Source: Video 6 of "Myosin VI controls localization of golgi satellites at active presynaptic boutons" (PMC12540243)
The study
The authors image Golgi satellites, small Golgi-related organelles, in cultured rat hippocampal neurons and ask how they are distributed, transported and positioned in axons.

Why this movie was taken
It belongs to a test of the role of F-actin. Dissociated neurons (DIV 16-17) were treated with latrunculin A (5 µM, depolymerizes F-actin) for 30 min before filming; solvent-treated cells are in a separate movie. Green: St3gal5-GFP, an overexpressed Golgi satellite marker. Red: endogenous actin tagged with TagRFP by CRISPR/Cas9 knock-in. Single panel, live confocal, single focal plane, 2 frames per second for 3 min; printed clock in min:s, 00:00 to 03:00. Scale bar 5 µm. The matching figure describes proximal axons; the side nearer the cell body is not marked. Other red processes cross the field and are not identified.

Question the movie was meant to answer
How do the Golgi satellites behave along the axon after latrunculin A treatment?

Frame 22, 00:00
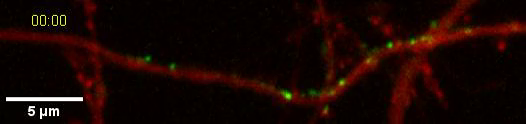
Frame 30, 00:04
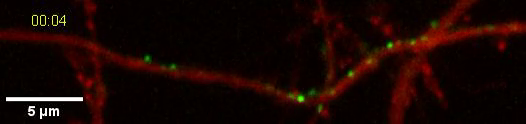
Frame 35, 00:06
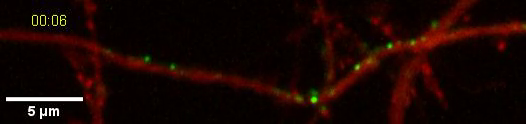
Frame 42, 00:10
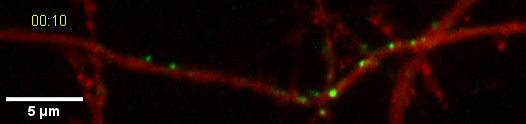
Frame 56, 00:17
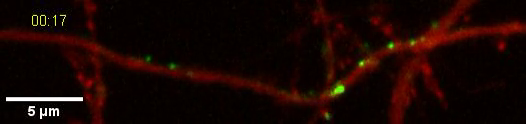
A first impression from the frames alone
A slow reverse creep, distinct from the faster runs, moves separate satellites opposite to prevailing traffic. Seen in frames: the satellite just before the main crossing retreats a little over 1 µm during about the first 1.5 min until it abuts the slope cluster. Another retreats from the first site to the far crossing over more than a minute, with a long halt there. The notes add a third beyond the main crossing. The fixed main-crossing satellite argues against field drift. Average speeds are far below the 0.3-0.8 µm/s of most forward runs and the one 1.2 µm/s reverse run. Inference: these may be tethered cargoes under weak dynein pull, balanced opposing motors, or cargo dragged by a slowly moving cytoskeletal or membrane structure. The directional bias of the slow class would be unusual if it came from random tether slack.

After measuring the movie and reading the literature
Slow organelle creep is real, runs both ways
In one axon, three small Golgi-like organelles creep one way at a few hundredths of a micrometre per second and two others creep the opposite way just as slowly; the paper's own kymograph already plots them, and the file's title card says this is the untreated control and not the drug-treated cell.

The test that the finding set for itself came out against it. It said that slow creep moves satellites opposite to prevailing traffic, and that equal creep in both directions would refute this. In the one axon filmed, three satellites creep left and two creep right at similar speeds. A linker blind to direction recovers two of each; it misses one faint leftward track, and at a stricter threshold one rightward track. Five tracks do not prove balance, but they rule out a slow class reserved for one direction.

The creep itself is real. The leftward satellites cover 4.6 µm in 138 s, 1.6 µm in 104 s and 4.5 µm in 122 s (15-37 nm/s), and the rightward ones go at 41 and 52 nm/s. Fixed neighbours move 0.6 µm or less in 180 s and the actin image shifts no more than 0.12 pixel, so this is not drift. In 5 s windows the leftward creepers never pass 175 nm/s. Steps shorter than the sampling interval remain possible. Split by speed, kymograph energy is four- to fivefold rightward in the fast band and 0.8-1.5 below 0.15 µm/s: fast traffic is polarised and slow movement nearly is not. Untreated Video 1 does not share that balance; its slow energy leans right.

Two facts change what the movie means. Its title card reads 'control', the sister file's reads 'latrunculin A treatment', and Fig. 5 shows this field as DMSO. So this is creep in an axon with intact actin. And the published kymograph is mine mirrored, matched by eye, with lines said to start at the cell body; if so, leftward creep is anterograde, the wrong way for weak dynein pull.

The best explanation, at about half, is motor-driven cargo hindered or tethered by actin while it moves between stalling sites. That mechanism is untested: no motor was blocked, and actin was not measured at the creepers. Two creepers arriving from opposite sides end 0.25 µm apart at the main crossing, which fits. In the latrunculin movie none of three long tracks creeps, too few to claim that creep is lost. In Video 1 I followed two creepers by hand, and the linker confirmed one.

The trajectories are already in Fig. 5b, though the text scores only runs, pauses and stationary events. The nearest independent result that I opened is lysosomes slowed and anchored at dendritic actin patches. What is left is a measured slow speed in one axon.

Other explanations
Drift or sample movement: excluded (<1%); red registration <=0.12 px, fixed neighbours, opposite creep in one field.
One flowing cytoskeletal or membrane structure: <5%; opposite creepers with fixed satellites between them. Single sliding microtubules or ER tubules carrying single satellites: about 15%, untested; axonal microtubule flow in young neurons is 0.23 µm/min, about 4 nm/s, one-way.
Special dynein-driven reverse mode: about 5%; 2 of 5 creepers go the other way and the likely polarity is wrong.
Random walk within tether slack: about 10%; up to 4.5 µm net travel argues against, track selection weakens this.
Unresolved short runs with pauses: about 20%; few 1 s windows reach run speed, but 0.5 s sampling cannot exclude sub-second steps, and no gap between slow and fast speeds was shown.
LatA as cause: about 3%, if title card and Fig. 5 are right.
(Shares are rough.)

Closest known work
PMC12540243 (source, opened): plots these trajectories and reports two-way satellites, actin-dependent slowing and pausing, myosin VI anchoring; does not separate a slow class.
PMC6669925 (opened), nearest independent: dendritic lysosomes stop, reverse, anchor and move more slowly at F-actin patches, myosin V tether. Differs: dendrites, lysosomes, no tens-of-nm/s class in the passages read.
PMC7578807 (opened): actin-supported synaptic-vesicle bouts in axons, about 0.35-0.6 µm/s; other cargo, faster.
PMC9635824 (opened): microtubule retrograde flow, slower, one-way.
PMC3046960: abstract only.
Left as new: only a measured speed (15-50 nm/s) for five plotted tracks.

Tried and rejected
Drift and shaft motion: rejected. Repeated frames beyond the title card: none. Slow bias against traffic: rejected by D and E and by band-wise energy, although the 10-30 nm/s band leans slightly left (0.78-0.89). Direction-blind linker: confirms A, B, D, E, misses C; recovers only 1 of 2 guided creepers in Video 1 and none at the strict threshold. Video 1 slow energy leans right (1.5-2.4 below 300 nm/s), so balance is not general; its fast traffic is nearer balance in the first measure (1.07), and its axon is crowded. LatA: linker found 3 tracks >=20 s, none creeping, too few to claim loss. With brightness compressed, LatA fast right/left falls to 1.32, so direction there is brightness-dependent. Track H mis-followed and dropped. 'Same two places' narrowed: 0.25 µm and 0.94 µm apart. MOESM4 taken for the DMSO movie: it is the calcium movie. One script failed for memory, rerun. Numerical match of Fig. 5b to my kymograph not possible; matched by eye.

